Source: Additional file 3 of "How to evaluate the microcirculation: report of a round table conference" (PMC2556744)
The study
A consensus report on how to acquire and score videos of the human microcirculation, mainly under the tongue, in critically ill patients. The scores cover vessel density, the proportion of vessels perfused, the type of flow in each image quadrant (absent, intermittent, sluggish or normal) and heterogeneity.

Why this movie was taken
It is one of four example clips scored with the proposed method; this one is from a patient with severe sepsis. It is a single greyscale view, without added dye, from a hand-held green-light device (orthogonal polarization spectral or sidestream dark field; which one is not stated). The site is probably sublingual, but the caption does not say. Haemoglobin in red blood cells absorbs the light, so blood-filled vessels look dark; vessel walls are not seen. Vessels under 20 µm are mostly capillaries, larger ones mostly venules. The 720 × 576 frame matches the PAL format (25 frames/s); the paper recommends clips of about 20 s. No clock or scale bar is visible.

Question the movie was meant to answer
How many small and large vessels are visible, and what type of flow does each vessel and each quadrant have?

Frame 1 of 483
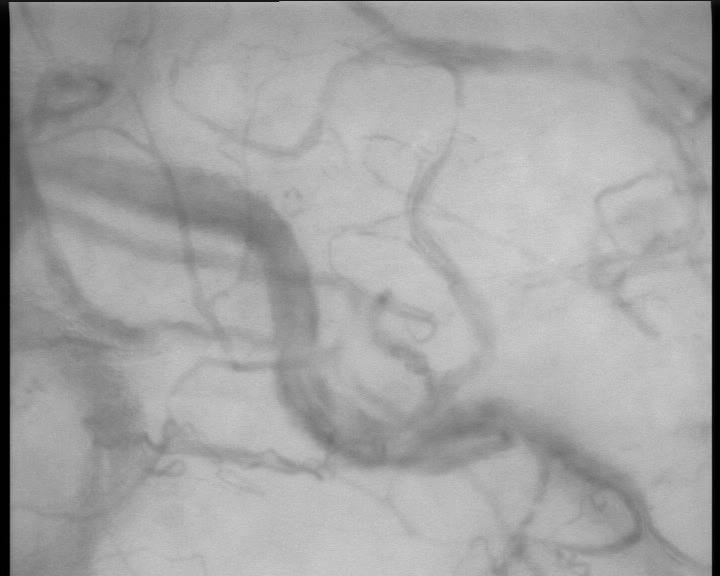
This is a mucosal microvascular bed, probably under the tongue. Arterioles normally feed capillaries, where red cells pass in near single file and release oxygen to the surrounding tissue, and the capillaries drain into converging venules. Haemoglobin supplies the contrast, so the frame shows red-cell columns rather than vessel walls, and a capillary that is empty or carries only plasma would go unseen.

A broad, winding vessel, most likely a collecting venule, dominates the network and is filled with red cells along its length; several smaller vessels join or cross it. Fine vessels, some of them looped or tortuous, lie between the larger trunks and leave wide areas of tissue without a visible red-cell supply. Some fade or break off along their course, which could mean gaps in the red-cell column or simply a vessel dipping out of focus.

In other studies of sepsis, stopped and intermittent capillaries lie close to well-perfused ones, and endothelial dysfunction, stiffer red cells and sticking leukocytes are the main suspects; microthrombi are seen less often (PMC3224481). Oxygen delivery then becomes patchy. A single frame cannot show whether that is happening here, because a filled vessel may be flowing or stagnant and a pale one may only hold a passing plasma gap. Only the movement of red cells and plasma gaps in later frames can separate these.

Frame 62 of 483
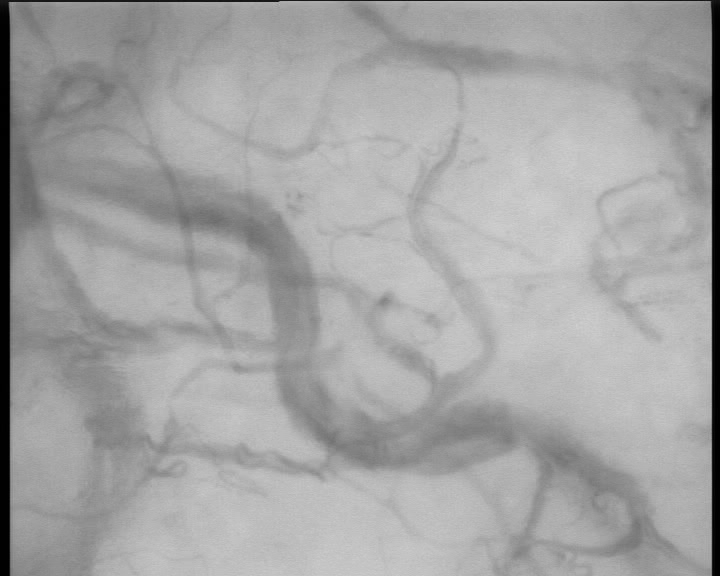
Blood is moving quickly through both venules and capillaries, over roughly 2.4 s if the clip runs at 25 frames/s. In the main venule the streaks travel from the end with the side loop, through the lower bend and on toward the broad upper limb. The long and the tortuous tributaries empty into that bend, so their streams enter side by side and keep rearranging before they mix. A red-cell gap runs the whole length of the long tributary in about 0.25 s and the tortuous tributary in about 0.5 s. Clumps in the tortuous tributary are therefore red-cell trains in transit.

The small capillary loop beside the tortuous tributary and the angular loop near the opposite edge of the bed both carry continuous flow. They pale repeatedly, but each pale moment usually lasts one frame, about 0.04 s, which is a plasma gap passing rather than a pause in flow. The fine branch leaving the angular loop's lower limb behaves differently: its streaks give way to separate cells near the end, so the cells there are probably slowing down.

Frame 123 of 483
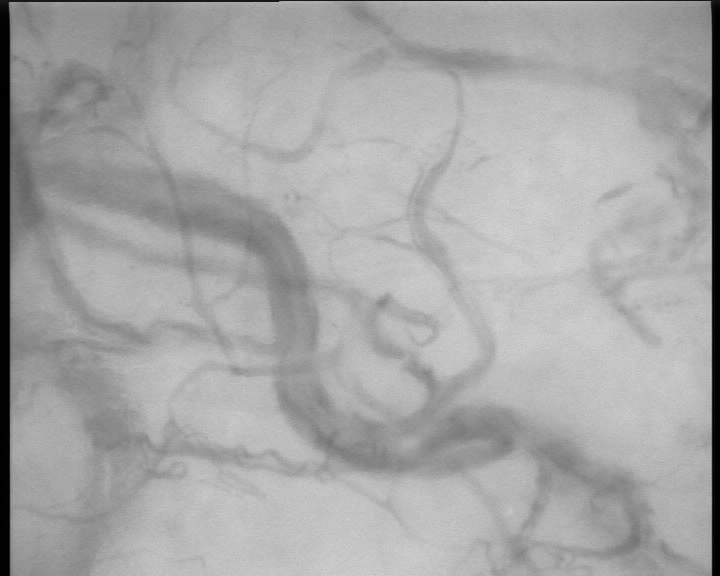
The whole network slows and recovers while one capillary comes to a stop. At about 4.4 s, red cells in several separate tributaries fall to roughly 55-80% of their usual speed together, after a milder dip at about 2.8 s, and they have nearly recovered 0.4 s later. This explains why contents look granular in many vessels at once: slower cells blur less. A common change in driving pressure is likely, but nothing here shows whether it is cardiac, respiratory or caused by the probe.

In the fine branch leaving the angular loop's lower limb, single cells creep away from the loop from about 2.4 s and are standing still as a spaced row by about 4.2 s. The neighbouring angular loop keeps flowing, so the stop is local. Low driving pressure, a leukocyte or stiff cells downstream could each cause it.

The angular loop itself is not losing supply. Its cells move from the upper limb down the descending limb in under 0.1 s, and the short red-cell segment at the end is one frame of a passing plasma gap. The small loop's losses are equally brief. The main venule stays filled.

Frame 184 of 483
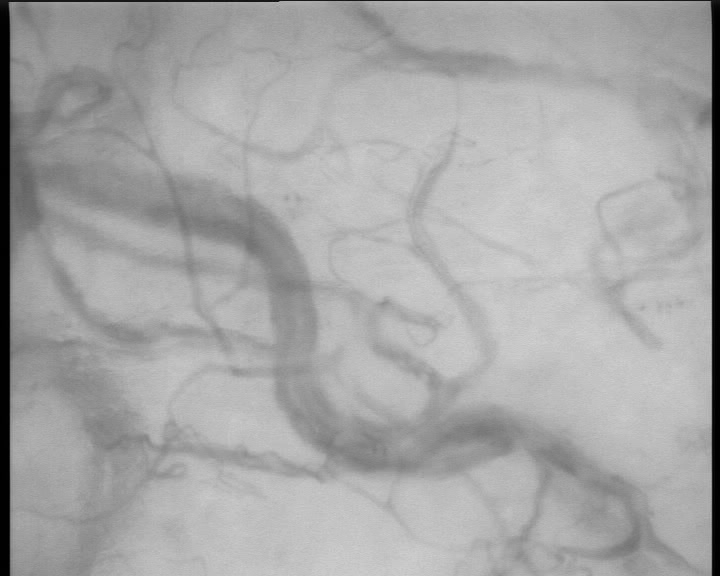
One capillary stands still while its neighbours flow. In the fine branch leaving the angular loop, the same few red cells keep their spacing and position through the whole interval, so these are stalled cells and not successive trains. The angular loop beside it continues to pass cells, with plasma gaps that mostly last one frame, about 0.04 s. Its gaps and those of the small loop are too brief to count as emptying, and their lack of synchrony is what independent plasma gaps would give.

In the small loop's limb, a pale body creeps toward the tortuous tributary from about 5.7 to 6.6 s while red cells stream past it far faster. A slow pale defect in a red-cell column is how rolling leukocytes appear in human sublingual imaging (PMC6164176), so this is probably a leukocyte rolling on the endothelium.

The long tributary's upper segment thins only for a frame or two at a time as red-cell trains pass. Its lower course stays fuller because fine branches deliver more cells midway. Small-vessel speed stays slightly below its level at the start of the clip, and the main venule remains filled.

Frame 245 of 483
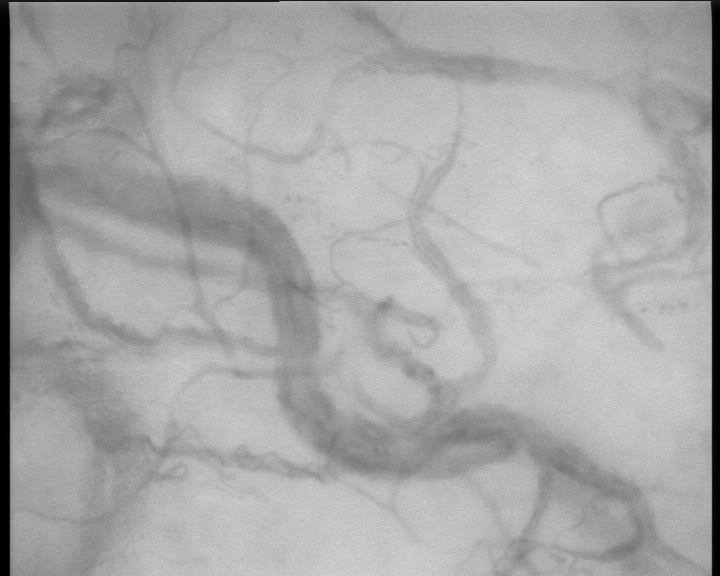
Two capillaries are now poorly supplied while the rest of the network flows. The same red cells still stand in the fine branch leaving the angular loop, which has now been stopped for more than 5 s. The fine side branch that drains into the long tributary's upper segment carries ever sparser cells, from short streaks to isolated dots, and is empty of red cells by about 9.6 s. Plasma may still be moving in it, because only red cells are visible.

The small loop, the angular loop and the long tributary keep flowing, with single-frame plasma gaps. Two strands run side by side in the long tributary's upper segment because a second feeder joins there and the streams have not yet mixed. A shared slowing to about 70% of the usual speed occurs near 8.5 s, but it ends without restarting the stalled branch.

In the small tributary on the main venule's opposite side, pale patches creep along at about one twentieth of the speed of the red cells around about 8-9 s. Rolling leukocytes are likely, although a plasma layer near the wall could look similar. The main venule stays filled.

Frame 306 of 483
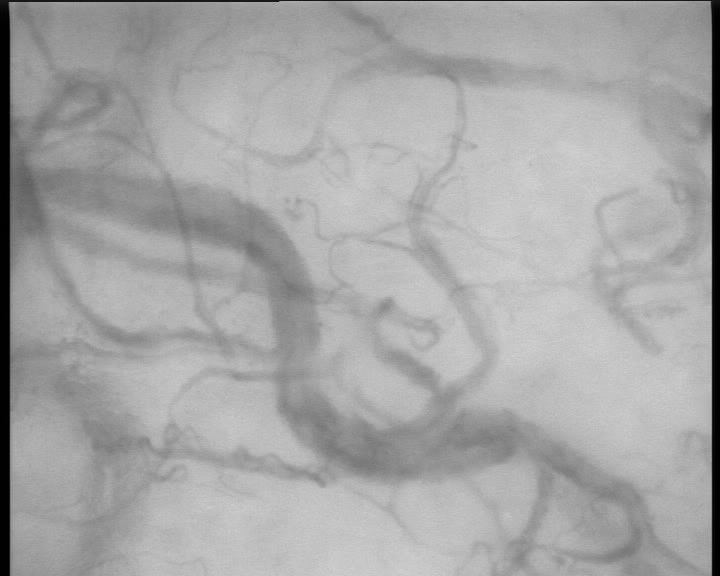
The stalled capillary starts to flow again. At about 10 s the row of red cells in the branch leaving the angular loop suddenly shifts, and moving dots and then streaks replace it. The stop lasted about 6 s, and its release coincides with a rise in red-cell speed across the network to about 20% above its median. A rise in driving pressure that pushed the cells past an obstacle is plausible, but the obstacle itself is not visible. A denser clump then passes along the branch within about 0.4 s near 12.2 s.

The side branch of the long tributary's upper segment stays without red cells until about 10.7 s, roughly 1.1 s in all, and then fills within a few frames. These two vessels therefore show real intermittence. By contrast, the angular loop and the long tributary's upper segment lose their columns for only a frame or two at a time, as plasma gaps pass in continuous flow.

The coiled red-cell cluster near the main venule's bend is the tip of a capillary. Its connecting thread appears and disappears as brief trains pass, and is clearly filled at the end. The main venule stays filled.

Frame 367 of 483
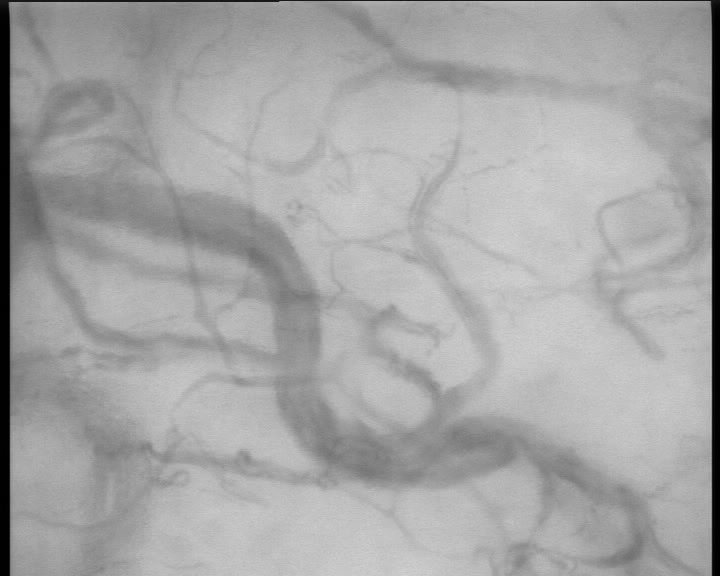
Most capillaries now receive a steady stream of red cells. The branch leaving the angular loop carries passing streaks and dots that change from frame to frame, so it is no longer stalled. The side branch of the long tributary's upper segment is better filled from about 14 s. Red-cell speed in the tributaries stays close to the clip's median, with only small shared dips.

The long tributary's upper segment still pales repeatedly, but each loss lasts about 0.04-0.08 s and travels down the vessel, so these are plasma gaps in flowing blood. Its lower course stays fuller because several fine branches, including an arc joining midway, drain into it.

A pale body again creeps along the small loop's limb toward the tortuous tributary, from about 14.0 to 14.6 s, while red cells pass beside it. It is probably a second rolling leukocyte. Such cells narrow a small vessel and could slow or clump the red cells near them, which may contribute to the loop's uneven filling. The tortuous tributary varies with the trains it receives. The main venule stays filled.

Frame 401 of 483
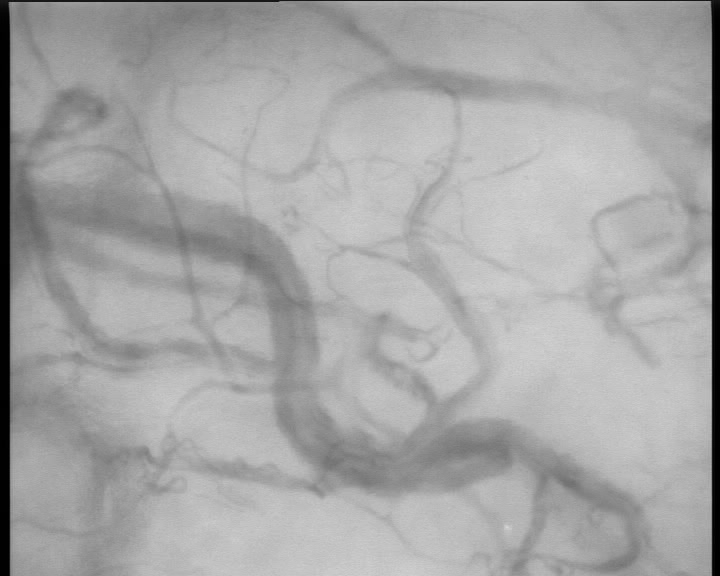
The side branch of the long tributary's upper segment becomes intermittent again while the rest of the network flows fast. It loses nearly all its red cells from about 15.0 to 15.7 s, carries only one or two isolated segments, and then fills as a continuous thread by about 15.8 s. The refill accompanies the highest shared red-cell speed of the clip so far, nearly 30% above the median, so a change in driving pressure may have helped. The branch leaving the angular loop keeps passing cells.

The long tributary's upper segment pales for single frames only and is otherwise filled, and the fine arc joining it midway moves its cells toward the tributary; an isolated red-cell segment in that arc is one train between two plasma gaps. The two loops show the same brief gaps. Continuous flow therefore persists next to one unreliable capillary.

The main venule never empties. The denser streak along its upper limb lies downstream of the bend where the tributaries enter, so it is probably inflow that has not yet mixed.

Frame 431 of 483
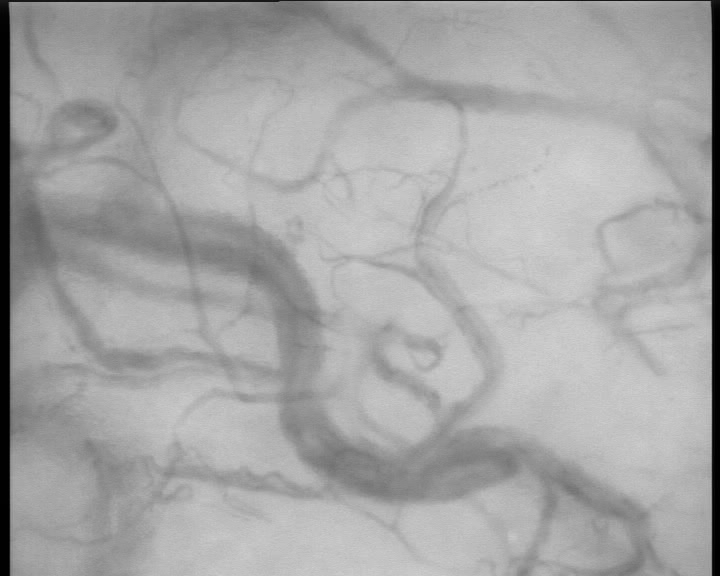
Red cells keep moving at slightly above median speed in the tributaries, and both capillary loops flow with brief plasma gaps. The small loop pales more often than before, for 1-3 frames each time, about 0.04-0.12 s.

The venule crossed by the long tributary's upper end carries one short plasma gap followed by an unusually dense red-cell column. The column's blunt front passes the crossing at about 16.8 s and has left the sharp part of the vessel within about 0.1 s, travelling away from the incoming trunk. The long tributary does not feed this venule. Its upper segment continues a fine capillary that runs along the venule's edge: gaps in that capillary reach the upper segment one frame, about 0.04 s, later and then run down toward the main venule, whereas the venule's own content does not predict them. The thread seen in the tributary at that moment is therefore a separate, chance gap.

The side branch near the upper segment stays well supplied, with trains separated by plasma. The main venule remains filled.

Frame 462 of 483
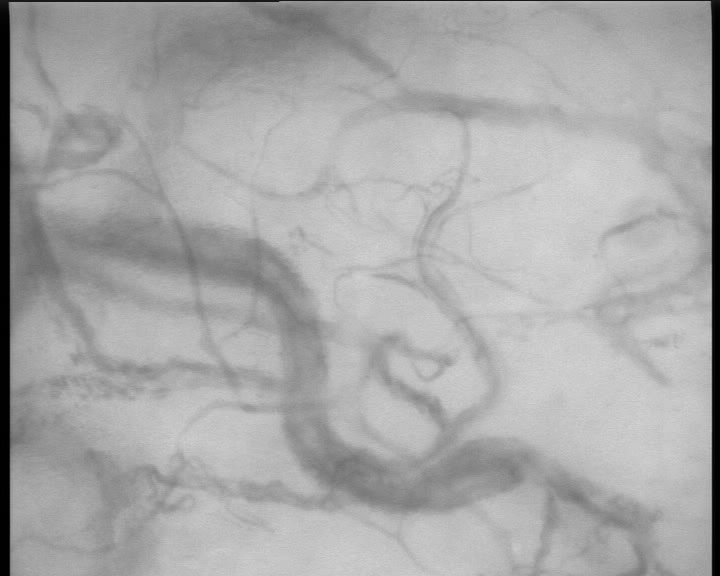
Red cells slow again in many vessels, and a capillary that had been flowing nearly stops. Between about 17.6 and 18.3 s, speed in the long, tortuous and other small tributaries falls from about 18% above the clip's median to about 13% below it. During the same period, the faint vessel beside the small tributary on the main venule's opposite side resolves into separate dark specks, probably single red cells or small aggregates. The simultaneous drop in measured speed makes slowing the best explanation; sharper focus may add to it. The fall is partial and not equal everywhere, because the fine arc hardly slows.

In the branch leaving the angular loop, a dense red-cell clump enters at about 18.1 s and creeps away from the loop, still inside the branch at the end. Its pace is far below that of earlier trains, so this vessel seems most sensitive to a drop in driving force, or contains a local narrowing.

The angular loop and the long tributary's upper segment keep flowing, with single-frame plasma gaps. A pale patch creeps along the opposite tributary, again probably a rolling leukocyte. The main venule stays filled.

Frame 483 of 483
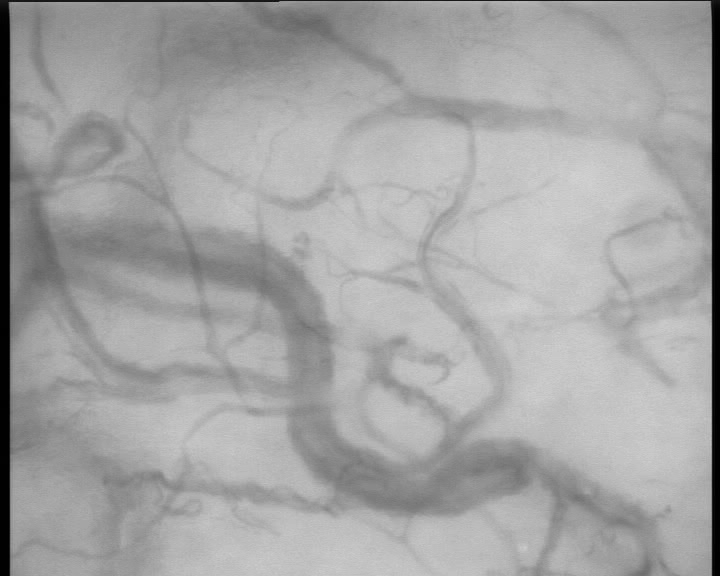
The network speeds up again and the slowed capillary clears. By about 18.8 s most tributaries are back above the clip's median speed, and most end 10-40% above it. The specks in the vessel beside the opposite tributary merge into streaks at about 18.6 s, and that tributary becomes a smooth column, as expected when faster cells blur. The red-cell clump in the branch leaving the angular loop moves off at about 18.6 s, after lingering about 0.4 s, in step with this recovery.

The angular loop is filled in nearly every frame. The long tributary's upper segment shows a short red-cell stub in only the second-last frame and is full in the last, so this is a plasma gap and not a loss of supply. The small loop's column varies in the same brief way.

The main venule never empties. Overall, most capillaries and all resolved venules carry fast, continuous flow with plasma gaps, while two fine branches were truly intermittent, one of them stopped for about 6 s. Such stopped capillaries beside flowing ones are known from sepsis (PMC3224481), but the cause of the stop is not visible here.

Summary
Arterioles normally send blood into capillaries, which release oxygen and drain into venules. Haemoglobin marks only the red cells here, so plasma-filled capillaries disappear from view. Times assume 25 frames/s (about 19 s in total).

The main venule stayed filled and carried blood from the end with the side loop, through the lower bend, to its upper limb. The long, tortuous and other small tributaries drained toward it without stopping. Both capillary loops and the long tributary's upper segment also flowed throughout: their columns broke up often, but a break usually lasted one frame, about 0.04 s, and travelled along the vessel as a plasma gap. Two fine branches were different. The branch leaving the angular loop slowed from about 2.4 s, held the same red cells in place from about 4.2 to 10.0 s, restarted, and nearly stopped again near 18.2 s. The side branch of the long tributary's upper segment had few or no red cells for about 1.1 s near 10 s and 0.6 s near 15.3 s.

Red-cell speed also rose and fell together in separate tributaries, with the deepest dip, to about 60% of the median, at 4.4 s. Granular columns belong mainly to these slow moments. Overall speed was lowest between about 3 and 10 s and higher afterward. The tissue shifts under the probe late in the clip, so contact pressure could contribute.

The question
The movie answers this largely. By eye, a time-averaged view shows roughly eight to ten large vessels and 35–45 small segments, but without a scale bar the 20 µm cutoff is a guess.

Every large vessel with resolvable streaks flowed continuously. In the quadrant with the angular loop and the long tributary's upper segment, most small vessels flowed continuously and two were intermittent (stalled at 123–245, moving at 306). The quadrant with the tortuous tributary and small loop was continuous. Flow by quadrant is scored on the predominant type, so a few stopped capillaries can go unrepresented (PMC3347715); I would score these two quadrants as continuous. The other two quadrants look continuous in their tributaries, but several faint vessels show no trackable gaps, so slow or absent flow there cannot be excluded.

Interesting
1. A single capillary stopped for about 6 s beside a fast-flowing loop, after the network began to slow, and restarted when shared speed peaked. I am confident of the stop and less so of the link. Local resistance from a leukocyte or stiff cells, exposed by low driving pressure, would explain it. Pulse, breathing and probe-pressure recording with labelled leukocytes could test this.

2. Pale bodies crept along the small loop at about 5.7–6.6 and 14.0–14.6 s while red cells passed beside them, and pale patches crept along the small tributary on the main venule's opposite side. Rolling leukocytes are likely, and they are more numerous in septic shock than in uninfected patients (PMC6164176). Confidence is moderate; labelled leukocytes would settle it.

3. The long tributary's upper segment continues a fine capillary along the edge of the venule it crosses, and does not join that venule: the capillary's gaps reach the segment one frame later, whereas the venule's content does not predict them. Confidence is fairly high. A slender vessel crossing the main venule's upper limb is also filled in every frame, but its direction is unresolved, so it could be an arteriole or a venule. Faster imaging would show which.

